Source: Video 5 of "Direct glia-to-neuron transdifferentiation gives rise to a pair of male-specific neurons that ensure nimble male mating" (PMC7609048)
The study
The authors examine a pair of cells in the tail of the nematode C. elegans that differ between the sexes, and test what they do in male mating, using reporters, electron microscopy, calcium imaging, laser ablation and behavioural assays.

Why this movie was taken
It is an example of normal mating behaviour, to be compared with other mating films. A wildtype adult male (in this study such animals carry a him mutation, which makes males more frequent) is with a paralysed unc-51(e359) hermaphrodite, used because a mate that does not move away makes mating easier to score. Single greyscale view, with no fluorescent marker shown. Printed labels mark the male, the hermaphrodite and her vulva, where the male must insert his spicules. During mating the male presses his tail against the mate and can move backward or forward along her body. A printed clock runs from 0 to 44 s; the caption says playback is sped up twofold. No scale bar is given.

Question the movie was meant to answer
How do the position, direction of movement and posture of the male tail change over time relative to the mate's body and vulva?

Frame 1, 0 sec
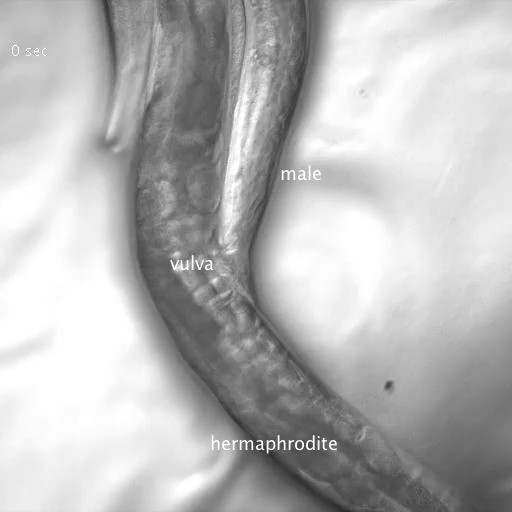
Mating in *C. elegans* is run largely by the male tail, a sensory and motor organ in which a cuticular fan carries paired rays that feel the mate's surface. The hook and post-cloacal sensilla around the cloaca detect the vulva, and a pair of hardened spicules is driven by its own muscles. From other work, a male normally presses his tail to the mate and backs along her, turning at her ends, until he reaches the vulva. There he stops and prods with the spicules until they enter and sperm can pass. Holding that position requires contact signals, and probably body-posture signals, to control backward and forward drive. The paralysed hermaphrodite largely removes her locomotion as a variable, so travel along her should mainly reflect the male's motor decisions.

The male already has his tail at or very near the vulva as filming begins. His posterior body lies along her flank, and the tail tapers and bends onto her surface beside the labelled opening, so the search phase is probably over or nearly so. Fine ridges at the contact may be rays or fan, but they overlap her tissue. This single frame cannot show whether he is moving, prodding or already inserted.

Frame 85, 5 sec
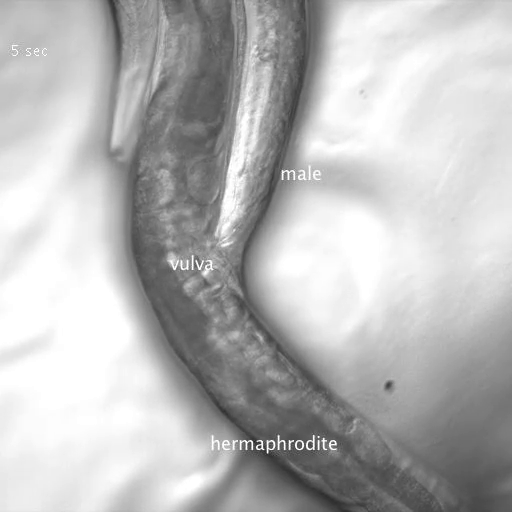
The male keeps his tail in the vulval region but makes a short correction there: he backs up a little and then comes forward again. Around 2 to 3 s the end of his tail slides past its starting point along her body, by a fraction of her width, and by 5 s it has largely returned.

A tapered end on her other flank, probably his head, swings and then withdraws as the tail backs up, and it reappears further along as the tail returns. If it belongs to him, the whole body is shuttling, with the motor circuit briefly switching from backward to forward drive. From other work, hook and post-cloacal sensilla hold such drive near the vulva, so this is probably a fine position adjustment, although prodding could also rock him.

Her body shifts slightly and bends more beside his tail, probably because he pushes her. Bright streaks at his tail end could be spicules, but insertion is not resolved.

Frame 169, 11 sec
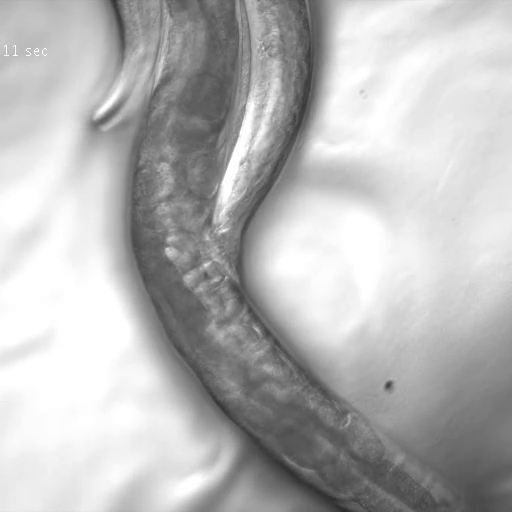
The male repeats the same short correction, backing his tail about a third of her width further along her by about 7 s and returning near his starting point by 8 s, then stays close to the vulva. This second backward-forward excursion favours local adjustment around a contact site over a resumed search. The presumed head again withdraws as the tail backs and reappears on its return, so the whole body probably shuttles, with backward and forward drive alternating.

From about 9 to 11 s his posterior body becomes more curved, bowing away from her before angling back in to the contact, and the presumed head bends outward. The tail keeps its site on her meanwhile: the slight shift of its tip is matched by her own tissues, so the pair moves together through the contact. Body-wall muscles are probably reshaping his posture while contact cues hold the tail. In other work, males take on an arched posture as they begin repeated spicule thrusts at the vulva (PMC3499252), so prodding is likely here. Such thrusts, at 7 to 11 per second, are too fast to follow in this film, and his spicules and her opening overlap too much to establish insertion.

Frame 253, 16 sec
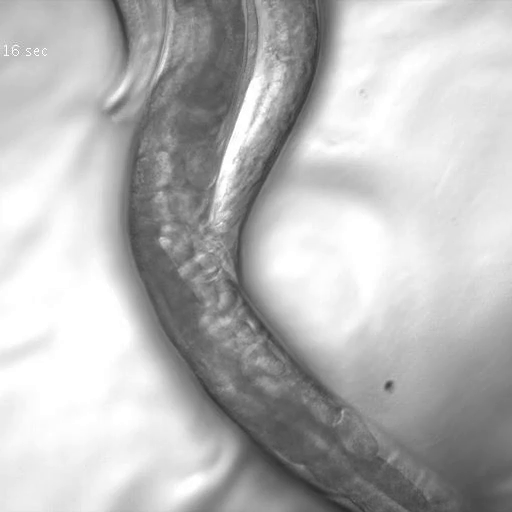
The male now holds his tail at the vulva instead of shuttling: for about 5 s it makes no backward-forward excursion like the earlier two, and it strays along her by less than a tenth of her width. Over the same seconds his tail and her internal tissues drift together by up to about a fifth of her width, so the pair probably moves as one through the contact. His posterior body keeps its outward bow and inward bend, which suggests that body-wall muscles are holding this posture, with contact cues suppressing locomotion.

The hold is not motionless. The presumed head draws in at about 12 s, reaches far out by 13 to 14 s, draws in briefly at 15 s, extends again and then withdraws from 16 s. His posterior body edges forward when the head reaches out and back when it draws in, so he is probably rocking his whole body slightly against the contact, with a head swing added. Weak alternating forward and backward drive, or pressing strokes at the vulva, would explain this.

Such a stop fits a male prodding at the vulva or already inserted. Overlapping tissue hides the spicules, so a hold on contact alone remains possible.

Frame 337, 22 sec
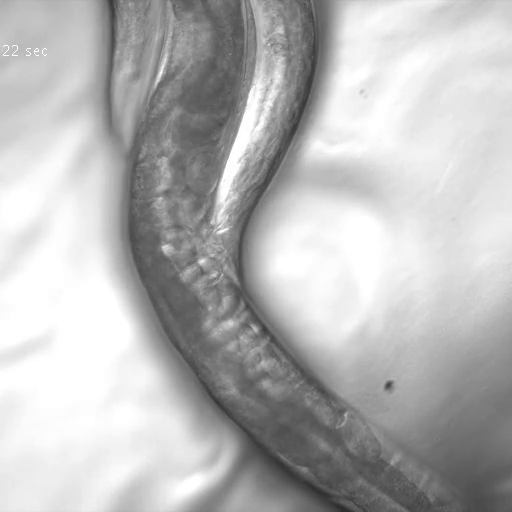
The male breaks his hold with a third short backward-forward excursion, then settles again. By 17 s his tail has slid tail-first along her by about a fifth of her width, well beyond the small shift of her own tissues, and the posterior body straightens somewhat. By 18 s he has come forward to about the same place, the outward bow has re-formed, and the tail stays there through 22 s. This slip makes it unlikely that the previous hold was a firm insertion. Contact held by hook and post-cloacal sensilla, with occasional lapses into backward drive, fits better, as does prodding that failed.

The short oblique streak at his tail end, present on and off since filming began, is sharp during the slip and stays through the new hold, moving with his tail. It could be protracted spicule tips, but refraction at the contact could also cause it, so entry is unproven.

The presumed head extends as the tail returns. Through the new hold his body rocks slightly, about once a second, extending the head on each forward stroke, while the head also bends inward to lie against her flank by 21 to 22 s. Neck and head muscles probably make that inward bend, since the tail stays on its site.

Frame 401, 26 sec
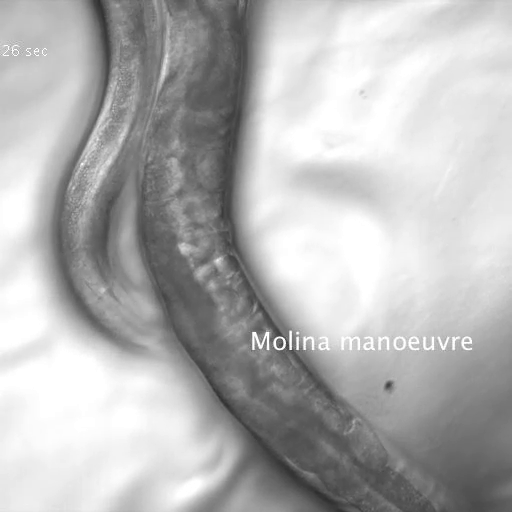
The male stops holding at the vulva and drives his whole body forward, sliding his tail away headfirst until it leaves the view by 26 s. The film names this the Molina manoeuvre; in other work, it is a longer forward run away from the vulva followed by backing onto it, probably resetting posture after failed insertion. Only the departure is visible so far.

As the tail leaves, the tapered end on her opposite flank advances smoothly, showing an internal pharynx-like line, so it is almost certainly his head. The coupled travel indicates sustained forward drive, unlike the earlier brief shuttles. By 26 s the head curls against her and his anterior body bows outward.

The bright streak travels with his tail, so it belongs to him, perhaps spicule tips, and refraction at a fixed contact site is less likely. The free departure argues against anchored insertion. Her bend relaxes once he leaves, supporting his tail's pressure as its cause.

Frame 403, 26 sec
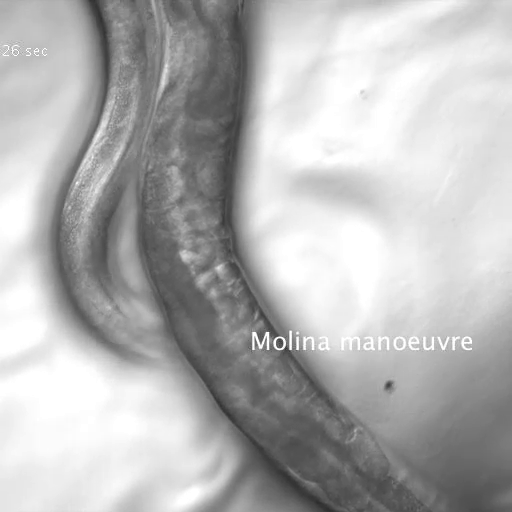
The male is still driving forward in the outward leg of the Molina manoeuvre, so the turn back to the vulva has not begun. Within the same clock second, his head slides further along and inward against her flank. The crossed mark between his granular intestine and his head, probably the grinder in the rear bulb of the pharynx, advances too. Her internal tissues shift the same way, but the surrounding agar shifts nearly as far, so most of that is the field moving. Measured against her tissues he gains about a tenth of her width, which is crawling over her; any dragging of her is slight at most.

The outward bow of his anterior body stays nearly fixed relative to her while this mark moves round the curve. That fits forward crawling, in which body-wall muscle bends travel tailward along him as he advances, more than a bend of the head alone. His tail remains out of view, so neither its posture nor its return can be judged.

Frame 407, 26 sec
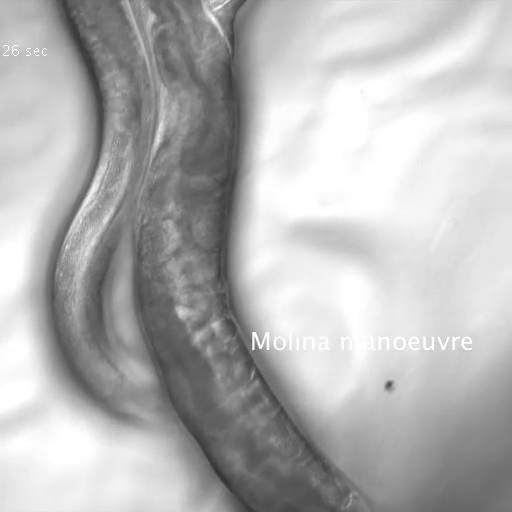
The male is still advancing along her in the outward leg of the Molina manoeuvre, and nothing yet marks its end. Much of the shift comes from the field being moved, because marks in the surrounding agar travel the same way. Measured against her internal tissues, though, his presumed grinder and the granular intestine behind it both gain a little over a tenth of her width in about a quarter of a second. That is perhaps somewhat slower than a moment before, but it is clear forward drive.

His anterior body keeps its outward bow, with the head curled against her flank, while these internal marks pass along the curve. Body-wall muscles are therefore probably passing the bend back along him as he crawls, rather than holding a frozen posture. No backing is visible.

On her opposite flank, pale lines and a notch come into view at the edge. They could be his tail end or her vulva, and are too cropped to show tail contact or return.

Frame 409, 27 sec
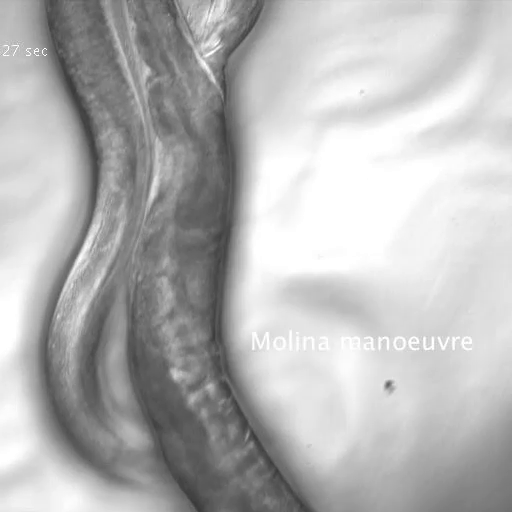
The male is still running forward, with his tail clear of the vulval region, and he has not begun backing. His tail is back in view mainly because the field moved, since her internal tissues shift the same way and further. Measured against those tissues, the granular intestine in his anterior body gains nearly another tenth of her width in this short interval, so forward drive continues.

This view settles the earlier uncertainty, because the pale lines and notch belong to his tail. Its tapered end, with bright fine streaks that could be rays or spicules, still lies against her flank. The run has therefore shifted the contact along her without visibly breaking it, probably leaving ray input available to guide a return. A small slit-like mark at her bend, a few body widths from his tail, may be the vacated vulva.

His head stays curled against her and the anterior bow persists while his body moves through it, as expected if body-wall muscles are carrying the bend tailward during forward crawling.

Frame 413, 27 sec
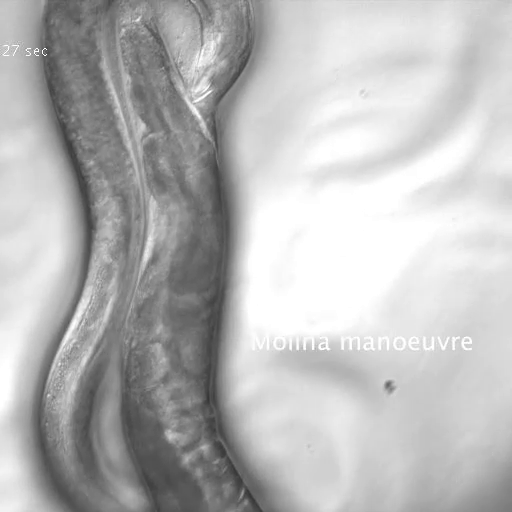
The male is still driving forward, away from the vulva: his tail stays pressed to the hermaphrodite's flank but slides headfirst along her by about a seventh of her width in a quarter of a second. The agar and her tissues also travel together as the field moves, so this is the motion left after that shift. His anterior body gains by the same amount against her tissues, so the whole body is crawling forward at nearly the speed of his departure from the vulva, rather than his posterior merely changing shape.

The wider view shows how he is arranged. A tapered tip, probably the end of her tail, lies inside the curve of his body, so he appears to wrap around it, with his anterior on one flank and his tail curled onto the other. That ventral curl, probably made by his ventral tail and body-wall muscles, keeps the tail against her. Sustained contact should let the rays guide backing later, but whether they are active cannot be seen.

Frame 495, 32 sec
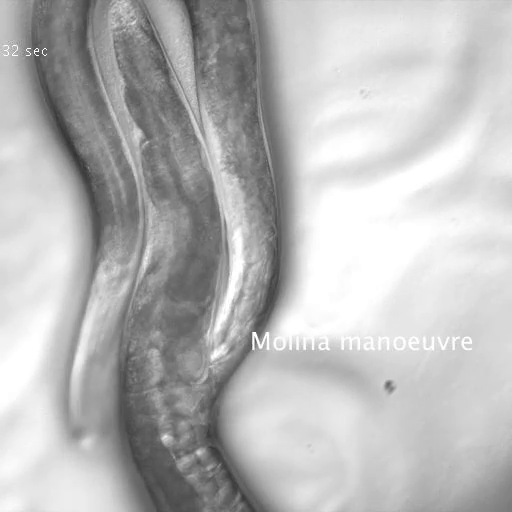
The male finishes the outward run, pauses briefly and then makes the return leg of the Molina manoeuvre. From 27 s his tail slides on along her flank by almost another two fifths of her width, slowing to a stop at about 29 s close to the tapered end of her body, while his head pushes out past her other side. For about a second the tail is then truly still on her while the head tip swings and reaches further, so here the head moves on its own.

At about 30 s he switches to sustained backward drive. By late in the 32nd second the tail has slid tail-first along her for about three of her body widths, keeping contact, at roughly twice the speed of his outward run, and his head withdraws to the near flank. This coupled travel shows whole-body backing, much longer than the earlier shuttles. His posterior body lies along her, with the tip bent in, probably by body-wall muscle, while rays probably guide the sliding contact.

He is heading for the presumed vulval slit but is still about half a body width short of it, and her bend deepens again beside his tail, consistent with renewed pressure. A curved edge over her there may be his fan. Neither stopping nor insertion is visible yet.

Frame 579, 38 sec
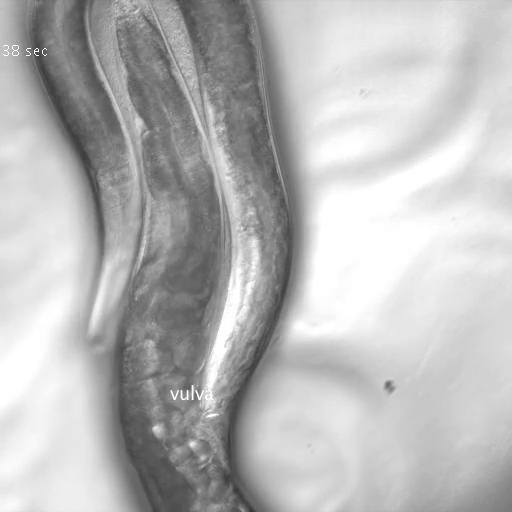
The male completes the return leg of the Molina manoeuvre: his tail backs about another half of her width, stops at the labelled vulva at about 33 s and stays on that site through 38 s. His head withdraws along her other flank until about 34 s, as expected for whole-body backing. Backward drive therefore ends sharply at the target. In other work, hook and post-cloacal sensilla detect the vulva and trigger this stop (PMC9802279), so they are probably acting here.

From about 36 s he begins to rock on the contact, roughly once a second. His head and pharynx move forward as his posterior body and tail shift slightly forward, then both go back, and her nearby tissues follow part of the way. This small whole-body shuttle could be pressing strokes at the vulva or leftover alternation of forward and backward drive.

His posterior body re-forms the long outward bow and angles back in to her, a posture probably held by body-wall muscle. The bright streak stays at the tail end and lies flatter by 38 s, which could mean spicule tips changing angle during prodding, but entry is not resolved. The curved edge I suggested might be fan stays roughly in place on her as his tail slides past, which weakens that reading.

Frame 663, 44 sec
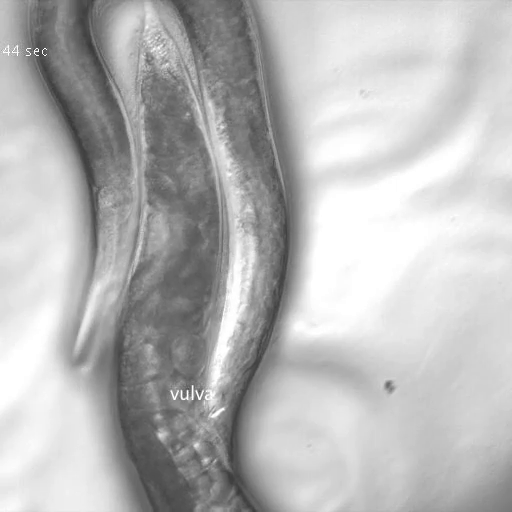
The male keeps his tail at the vulva to about the end of the film, with no excursion like the earlier shuttles. Counted from its return at about 33 s, this is his longest hold. He goes on rocking slightly, about once a second: his head and pharynx advance as his posterior body and tail edge forward, then draw back together, and her tissues are pulled along part of the way. The head extensions are therefore largely part of a whole-body stroke, with an outward swing of the head added at about 39 to 41 s. His bowed posterior body stays angled into the contact, so body-wall muscles probably maintain the posture while vulval contact cues restrain travel. The bright streak at his tail end stays flat until about 41 s, then tilts and looks longer by 44 s. Spicule tips being prodded or re-angled could explain that, but refraction could too, and neither insertion nor sperm transfer is visible.

From about 42 s, the hermaphrodite's tapered end, probably her tail, shortens toward the vulva by nearly half her width, and her dark intestine shifts with it while the vulval region moves far less. This could be the posterior contraction of her defecation cycle, which in other work recurs every 50 to 60 s (PMC4657007), though a single event cannot confirm it.

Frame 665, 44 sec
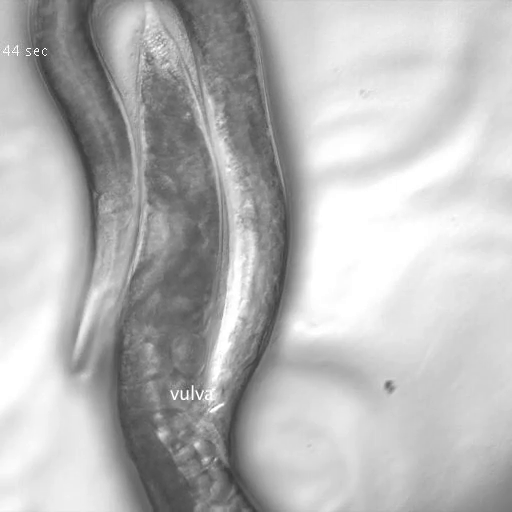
The male stays at the vulva in these last moments but creeps forward very slightly, by about a twentieth of her width. His head and the presumed grinder of his pharynx advance together along her flank, while the bright streak at his tail end shifts toward his own front end. Her internal tissues barely move. This is therefore another forward stroke of the whole-body rocking seen through this hold, but it carries the tail slightly further along her than the earlier strokes did. Forward drive leaking through the hold would explain it, and a new departure could be starting, but the film stops too soon to tell. Withdrawn or re-angled spicules could add to the shift of the streak.

His bowed posterior body keeps its shape, so body-wall muscles are probably still holding that posture. The streak's freedom to shift gives no support for anchored insertion, and entry and sperm transfer remain unproven as the film ends. Her shortened tail end shows no clear relaxation yet, so the defecation reading is untested.

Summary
The male tail is both sense organ and motor target. In other work, rays guide contact along the mate, hook and post-cloacal sensilla detect the vulva and stop backing, and the spicules then prod, often with the body arched (PMC9802279, PMC3499252). Here the male starts with his tail at or near the vulva (0 s) and makes two short backward-forward corrections (about 2–5 s and 5–8 s). He bows his posterior body from about 9 to 11 s and holds to 16 s, slips back and returns (16–18 s), and holds again to 22 s. Sustained forward drive then carries his tail away in the labelled Molina manoeuvre, and he keeps running forward, tail still against her, until about 29 s. He pauses for about a second near her body end, then from about 30 s backs more than three of her body widths and stops at the vulva by about 33 s, about twice as fast as he left. He stays there to 44 s, rocking slightly about once a second and creeping forward at the very end. Contact cues probably switch drive between travel and holding, while body-wall muscles set posture. Insertion and sperm transfer are never resolved.

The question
The movie answers this clearly for tail position and travel direction, and partly for posture. The tail is at or near the vulva at 0 s, holds there at 16 s, is well away and still moving forward at 26–27 s, turns round after a pause at about 29–30 s, is backing and about half a body width short of the vulva at 32 s, and is at the labelled vulva at 44 s. Between holds the male backs briefly, runs forward once and returns tail-first. His posterior body is bowed outward and angled into her during holds (16 and 44 s), straightens somewhat during the 17 s slip, and curls round her tail end at the far end of the run. Fine tail posture, spicule position and whether the last hold succeeds are not answered, because the tissues overlap. One mating cannot show how typical this sequence is.

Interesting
1. The male is not still during holds. His whole body rocks about once a second (clearest at 36–44 s), with head, pharynx and posterior body moving together and her tissues following part of the way. Only in the pause near 29–30 s does the head clearly move while the tail is still. Forward and backward drive may keep alternating weakly under restraint from vulval contact, or these may be pressing strokes. I am confident of the coupling, less so of the cause. Tracking the body together with calcium imaging of the forward and backward command neurons would test it.

2. A bright streak at his tail end is present from the start, travels with him as he leaves and returns, and changes angle in the last hold. Spicule tips may stay partly protracted through the manoeuvre, perhaps after failed prodding. Confidence is low, since refraction or another tail structure could mimic this. High-magnification imaging of labelled spicules or protractor-muscle calcium would decide.

3. The hermaphrodite's posterior end shortens from about 42 s while her vulval region moves far less. This could be her defecation contraction, which in other work recurs every 50 to 60 s (PMC4657007), or a response to contact. Confidence is low, with one event and no visible relaxation. Longer films with intestinal calcium imaging, with and without a male, could test whether it recurs rhythmically or follows prodding.

